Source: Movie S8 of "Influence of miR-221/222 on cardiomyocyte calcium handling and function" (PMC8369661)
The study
The authors transfect cardiac muscle cells with mimics of the microRNAs miR-221 or miR-222, or a control mimic, and test calcium handling, spontaneous contraction and the response to the β-adrenergic agonist isoprenaline (ISO).

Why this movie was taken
It belongs to a set recording spontaneous contraction of neonatal mouse (C57BL/6J) cardiomyocytes, about 7–8 days in culture, before and after ISO. This dish was transfected with miR-222 mimic; the movie is the second recording in 10 µM ISO (ISO 2), started 90 s after the end of the first ISO recording, roughly 4–4.5 min after the buffer change. Matching movies show control-mimic cells. Cultures also contain non-cardiomyocytes such as fibroblasts. Single brightfield view, unstained, no fluorescent marker, at 37 °C. The recording is stated to last 30 s (335 frames, so about 0.09 s per frame); no clock or scale bar is printed.

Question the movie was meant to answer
Do miR-222-transfected cells contract spontaneously at this later time in ISO, where, and how often?

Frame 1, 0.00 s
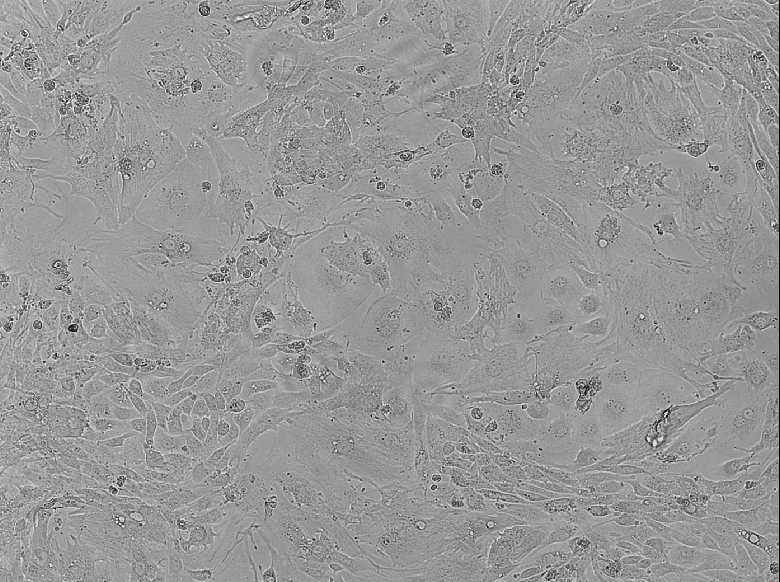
This culture is a mixed sheet of neonatal mouse heart cells in which beating cardiomyocytes share the dish with non-muscle cells. In a cardiomyocyte, spontaneous depolarisation opens L-type calcium channels; the entering calcium triggers release from the sarcoplasmic reticulum through ryanodine receptors, and calcium binding to troponin lets the sarcomeres shorten. SERCA and the sodium-calcium exchanger then clear the calcium, and gap junctions can pass excitation to neighbours. Isoprenaline acts through β-adrenergic receptors, cAMP and PKA, normally making beats faster, stronger and quicker to relax. The test is whether cells given miR-222 mimic, which may lower proteins in this pathway, still beat after several minutes in the drug.

The cells are attached and locally confluent, but unevenly organised. Small polygonal cells pack tightly in the enlarged patch, elongated cells align in bundles nearby, and very broad, thin cells spread between them; the last are probably fibroblasts, though without a marker shape cannot settle identity. Scattered dark, rounded cells and granular clumps are probably dying or poorly attached cells. Close contacts could allow coupling or passive tugging, so a moving cell need not be the one contracting. One still frame cannot show whether any cell is beating; this serves as the positional reference.

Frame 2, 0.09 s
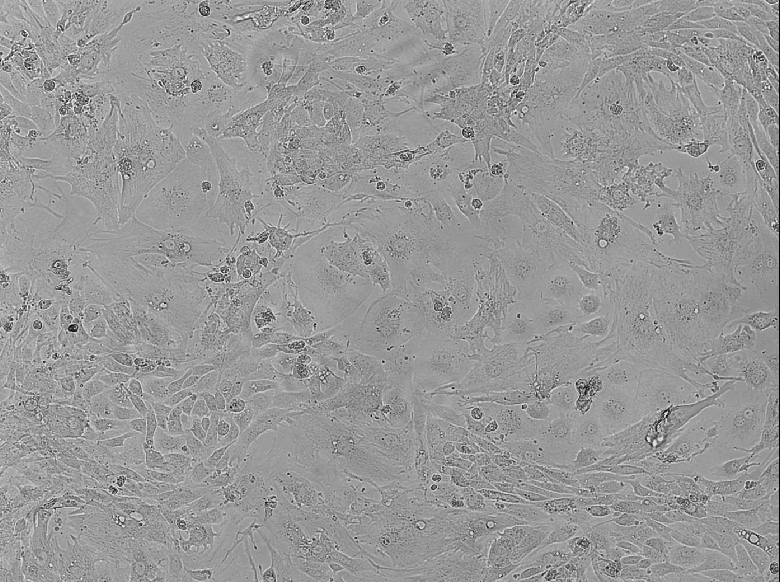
One group of cardiomyocytes is finishing a beat as the recording opens. The layered elongated cells just below the packed polygonal patch, together with the broad cell they curve over, slide back to their resting position within this 90 ms. The shift is small, perhaps a quarter of a full twitch, and nothing else in the sheet moves with it: the polygonal cells keep their borders, and the broad granular neighbour is still.

This is most likely the tail of relaxation. SERCA and the sodium-calcium exchanger would be lowering cytosolic calcium, cross-bridges letting go, and titin and the adhesions pulling the cell back to length. The movement belongs to a connected patch rather than a single cell, so these cells are probably coupled or tug one another passively. At least one site therefore beats in isoprenaline despite the miR-222 mimic; one relaxation gives no rate.

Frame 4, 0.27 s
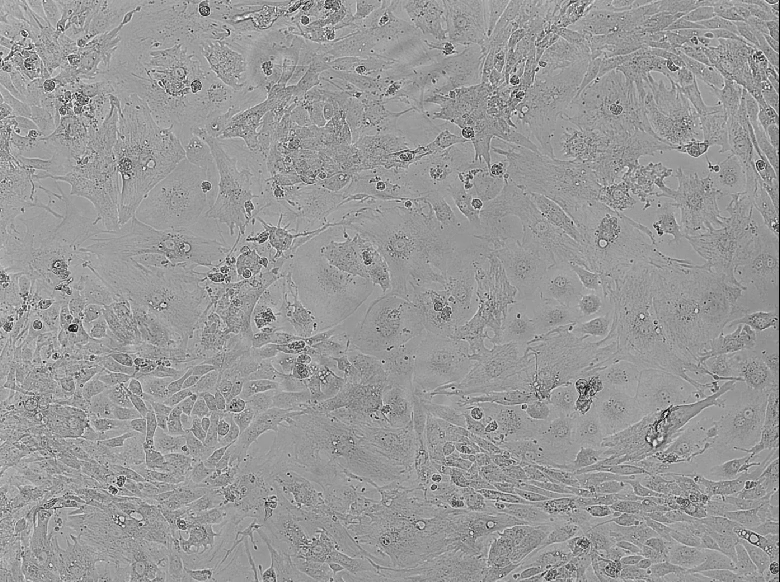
One small cell near the centre twitches briefly in this 180 ms and is back at rest by its end. It is the compact granular cell ringed by small rounded bodies, next to the spiky cell. The jerk lasts about one frame and is weak, so this is either a lone myocyte with its own pacemaking or spontaneous calcium release, or a cell tugged by something hidden; the spiky cell and broad neighbours do not join in. A twitch this short can begin and end between looks about 0.2 s apart, so matching start and end positions do not prove rest.

The large spread cells keep their corners and edges in place. They carry fine straight lines toward their tapered corners, probably actin stress fibres. If so, they hold steady, non-muscle myosin tension on their adhesions, which is regulated through Rho kinase and myosin light chain rather than troponin and does not pulse with each beat. Their stillness says little about the cardiomyocytes.

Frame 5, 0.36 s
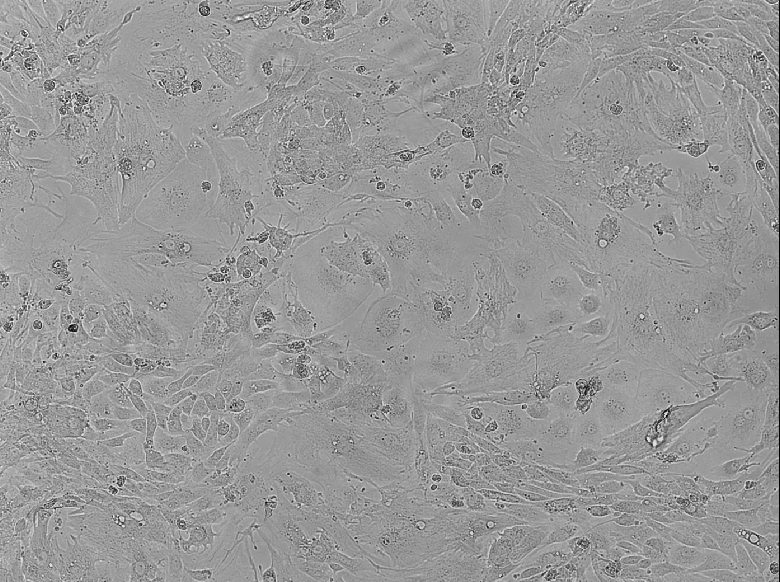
The cardiomyocytes are between beats over this 90 ms. The layered group that was relaxing at the start stays at its resting position, the compact granular cell near the centre does not twitch again, and in the central region the spiky cell and its long process hold still, with nothing tugging the thin strands between them.

This is probably diastole rather than quiescence, because at least one patch has just relaxed. In diastole cytosolic calcium is low and few cross-bridges are attached, while pacemaking currents and any spontaneous calcium release move the membrane slowly toward threshold; brightfield shows none of that directly. About 0.27 s has now passed since the layered group came to rest, so it is not beating much above three per second. Slower rhythms still fit, and an effect of miR-222 cannot yet be judged.

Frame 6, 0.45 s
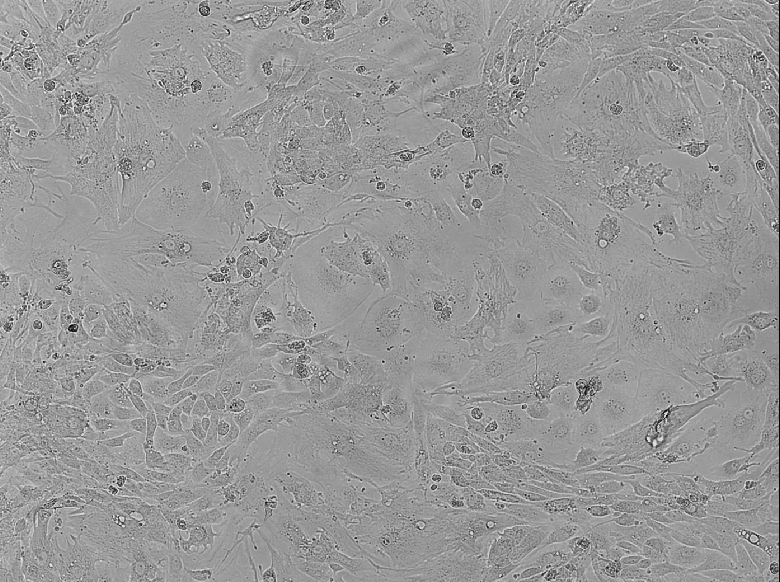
The next beat begins at one side of the sheet. The cells under and around the dark granular clumps, and a second group at the nearby margin of the field, jerk together within this 90 ms. Nothing else has joined yet: the layered group below the polygonal patch is still at rest. The two broad cells that meet along a narrow slit-like gap, close to the contracting clump, keep the gap unchanged and so are not pulled.

Two separated groups moving in the same frame suggest shared excitation, either through cardiomyocytes that link them or from a source outside the field. In these cells depolarisation would be opening L-type channels and triggering sarcoplasmic reticulum release, although only the shortening is visible. The stillness elsewhere means either that the beat is local or that it has not yet spread. Some miR-222-treated cells clearly do contract in isoprenaline; the rate needs more beats.

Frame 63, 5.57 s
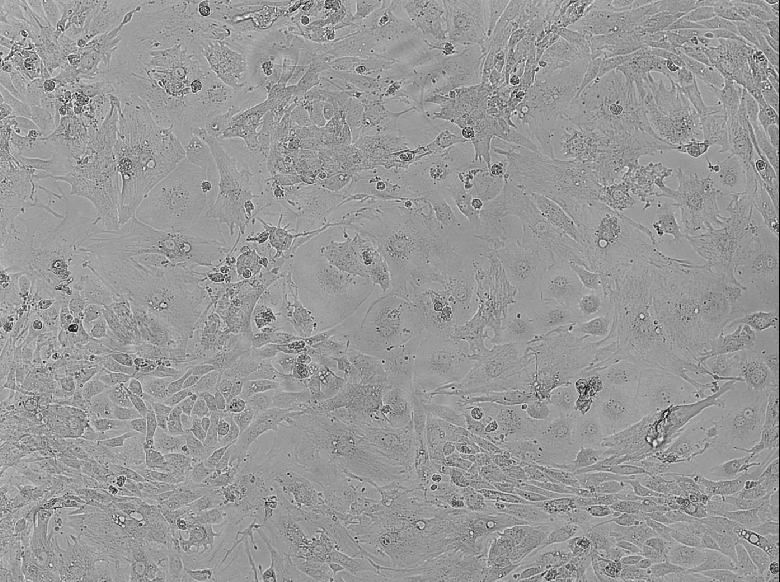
Beats now sweep repeatedly across the dish, about ten in these five seconds, or two per second. A typical one starts in the clump-bearing cells and the margin group, reaches the layered cells below the polygonal patch up to a frame later, and then the fan-shaped, folded cell on the opposite side of the field. The whole passage takes about 0.1–0.2 s. The last one passes within the final half second, and the cells are back at rest at its end.

The consistent order suggests excitation conducted through coupled cardiomyocytes, since cells tugged passively should not respond so far away. The polygonal patch and the aligned bundle stay still, so they are probably mostly non-muscle cells or poorly coupled. Each twitch lasts only one or two frames, which suits rapid calcium removal under β-adrenergic drive. A large many-cornered cell outside this pattern twitches only about twice. No cell is left shortened, so severe calcium overload is not evident.

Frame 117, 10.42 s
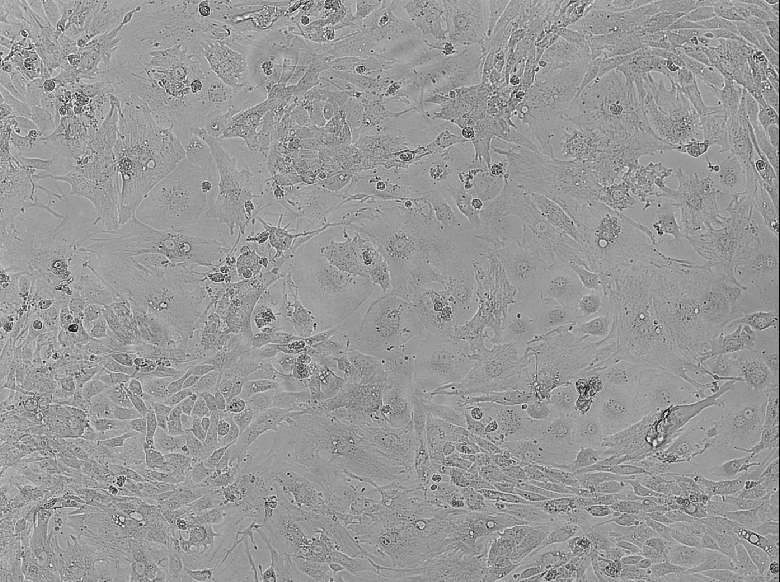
The coupled cells keep beating together, nine times since 5.57 s, at nearly the same mean rate but unevenly, with gaps from about 0.4 to 0.8 s. The fan-shaped cell beside the dense refractile clump jerks strongly at its fold each time and returns. One such twitch passes within the last half second, just after the clump-bearing and layered cells have moved. The flat cells around it and the aligned bundle below keep their spacing, so its force is largely absorbed locally.

The unevenness is shared by widely separated cells, so it probably arises at the pacemaking source or along the common path rather than in each cell. Beat-to-beat variability is also a normal property of spontaneously active murine cardiomyocyte cultures (PMC9541716), so it need not mean toxicity from isoprenaline or miR-222.

By contrast, the large many-cornered cell twitches about three times in this interval, largely on its own schedule. It is probably weakly coupled to the rest.

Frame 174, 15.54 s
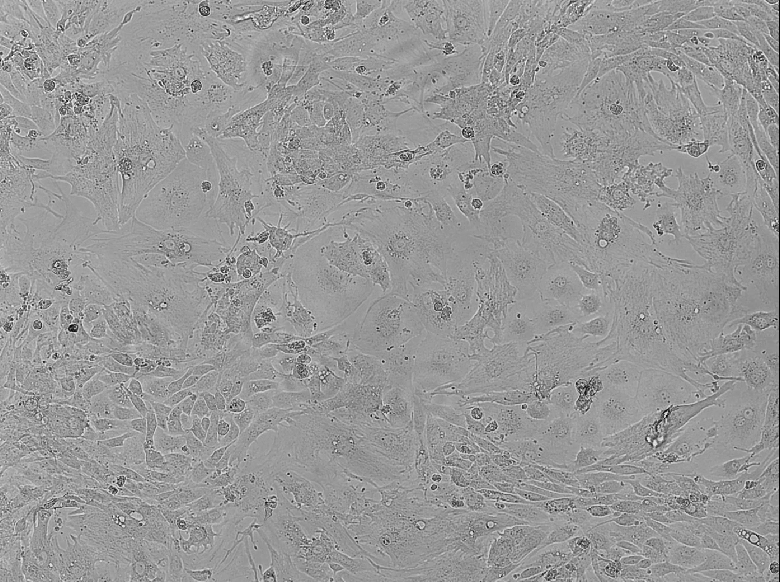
Two rhythms now run side by side. The coupled network beats nine more times, and the last two waves reach the fan-shaped cell in the final half second. Near 10.7 s the network pauses for about a second. Near 12.9 s the margin cells contract, but the layered group barely moves and the fan-shaped cell not at all, so that beat probably failed to conduct.

Meanwhile the large many-cornered cell speeds up, from occasional twitches to about eleven in this interval, and by the end it twitches roughly every quarter second, faster than the network. It does not drag the network with it. A separate focus has therefore become active, perhaps through enhanced pacemaking or calcium release from an over-filled sarcoplasmic reticulum, both of which β-adrenergic drive can promote. Brightfield cannot choose between them.

The aligned bundle and the flat cells above it remain still. Coupling is evidently patchy, with non-muscle-like cells lying between the beating islands.

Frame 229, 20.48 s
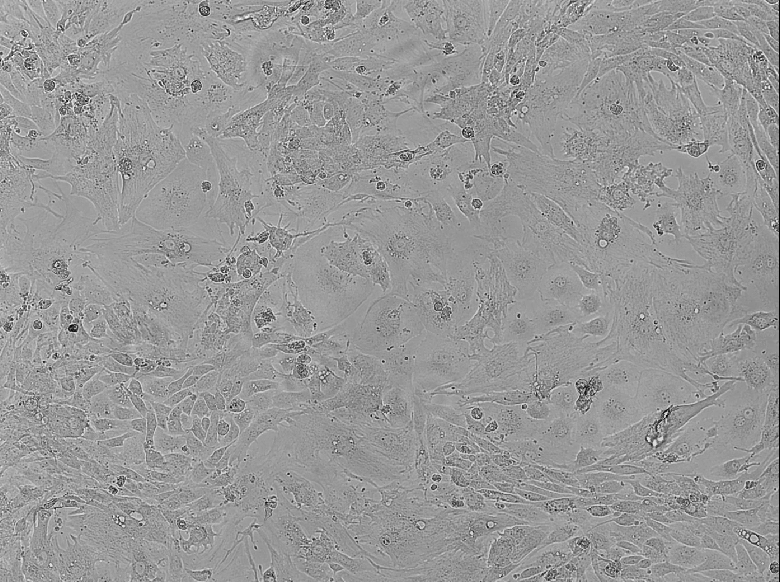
The large many-cornered cell is now in a fast run, twitching about four to five times per second, while the coupled network keeps to about two per second with ten beats in this interval. At four to five per second each twitch gets only two or three frames, so the exact rate is less certain than the contrast.

Their independence argues that this cell has its own source of excitation and is poorly connected to its neighbours. During isoprenaline, raised calcium loading and pacemaking current could both sustain such a run; which applies here is a guess.

The network beat still crosses from the clump-bearing cells to the fan-shaped cell, and one passes in the last half second. In the packed polygonal patch, the elongated cells wedged between their neighbours keep their bright borders and narrow gaps, even as the layered group just below pulls and releases. These are probably not contractile. Resting positions return after each network beat.

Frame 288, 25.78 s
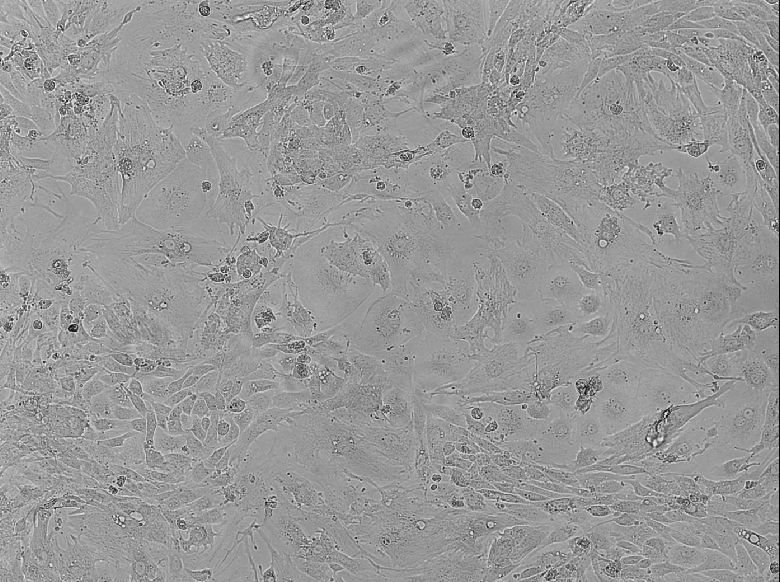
The fast run in the many-cornered cell slows from about 20.5 s and stops near 23.4 s, leaving one isolated twitch near 25.7 s. A self-ending run suggests an unstable source, such as calcium-driven afterdepolarisations or pacemaking that drifts out of range, rather than steady pacing.

The coupled network continues but is slower: eight beats reach the fan-shaped cell, with one gap of about a second. The margin cells contract ten times, two more than the fan-shaped cell, so some upstream beats probably fail on the way. The final network beat arrives in the last frames, and the fan-shaped cell is still relaxing at the end.

The thin process crossing the broad, flat cells and the aligned bundle stay in place. The resting position of the fan-shaped cell creeps slightly opposite to its twitch, by about a fifth of the twitch size, which does not look like contracture; a small focus change could also produce it.

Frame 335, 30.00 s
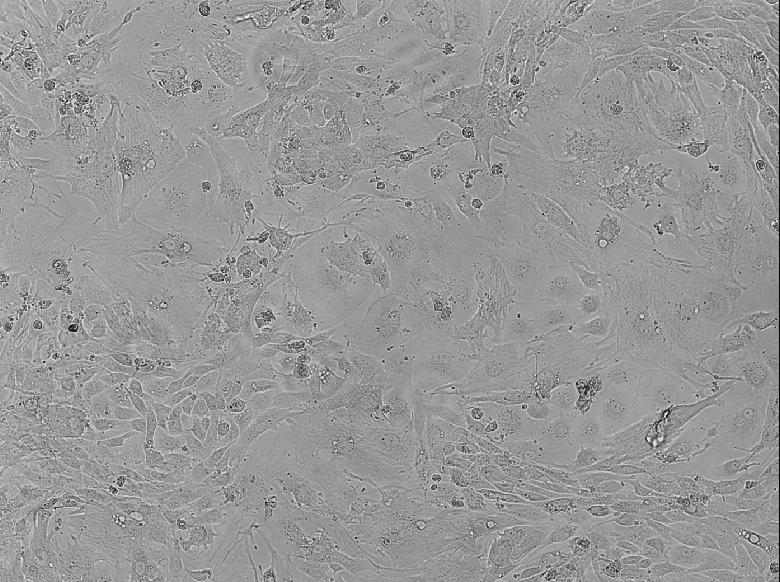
The recording ends mid-beat. In the last 300 ms contraction passes from the clump-bearing cells to the layered group and then to the fan-shaped cell, which is still relaxing in the final frame. Seven such beats reach that cell after 25.78 s, bringing its total to about 53 in 30 s, or 1.8 per second. The many-cornered cell has nearly fallen silent, with about two weak twitches.

The elongated cells in the aligned bundle keep their end-to-end spacing throughout, although broad granular cells beneath it move with the network beat. The beating cells therefore lie in islands that share one rhythm across still ground.

In HL-1 cardiomyocytes, miR-221/222 mimics lower L-type calcium current, and both target Cacna1c (PMC7058603). Here enough calcium entry evidently remains for regular excitation and brisk twitches under isoprenaline. Whether the rate or the number of contracting cells is lower than it would otherwise be cannot be read from this dish alone.

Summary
This is a mixed culture in which a cardiomyocyte contracts when membrane depolarisation admits calcium, the sarcoplasmic reticulum releases more, and the sarcomeres shorten. Calcium removal then lets it relax. Isoprenaline, through cAMP and PKA, normally speeds each step.

The culture beats throughout. About a quarter of the field moves, in separate islands that share one rhythm. A typical beat starts in the clump-bearing cells and the margin group at one side. It reaches the layered cells below the polygonal patch up to a frame later, and then the fan-shaped, folded cell across the field. The passage takes about 0.1–0.2 s, and each twitch lasts one or two frames. A large many-cornered cell follows its own rhythm, including a run of four to five twitches per second from about 14.5 to 20.5 s. A small granular cell near the centre also twitches weakly, about three times per second. The polygonal patch and most of the aligned bundle never visibly contract. No contracture develops; the fan-shaped cell's resting position creeps only slightly, opposite to its twitch.

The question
Yes: miR-222-transfected cells still contract spontaneously at this later time in isoprenaline. The main sites are the clump-bearing and margin groups, the layered cells and the fan-shaped cell, with smaller groups between them and beyond. The layered cells and the fan-shaped cell each beat about 53 times in 30 s, about 1.8 per second or 106 per minute, with gaps of about 0.4–1.0 s. The upstream groups beat about 58–60 times.

In the matching recordings of this dish, the layered group beat about 35 times in 30 s before the drug and 51 in the first isoprenaline recording, and twitches shortened from about 0.25 to 0.1 s. The drug response is therefore present and still held here. A control-mimic dish moved over about two thirds of its field and went from about 49 to 92–96 beats. That could mean fewer contracting cells and a smaller rate response with miR-222, but one dish of each, possibly plated differently, cannot show it.

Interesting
The beat crosses the field in a consistent order, and a few upstream beats fail to reach the far side. Before the drug, the clump-bearing group beat about 43 times while the fan-shaped cell beat only 29, so isoprenaline may make conduction more reliable here. The order is fairly certain; the improvement is a guess from counts. Voltage mapping with a gap-junction blocker, before and after isoprenaline, would test it.

The many-cornered cell has fast, self-ending runs in both isoprenaline recordings, but only about eight twitches before the drug. Spontaneous calcium release or enhanced pacemaking could drive these. The independence is clear, the cause is not. Simultaneous voltage and calcium imaging, with ryanodine or an If blocker, would separate them.

Twitches shorten in isoprenaline in both the miR-222 and control dishes. This suits PKA phosphorylation of phospholamban, which lifts its inhibition of SERCA (PMC6642276). Much of the variation in apparent twitch size probably comes from sampling a 0.1 s event every 0.09 s. Recording at 100 frames per second or more with calcium dye would show the true amplitudes.

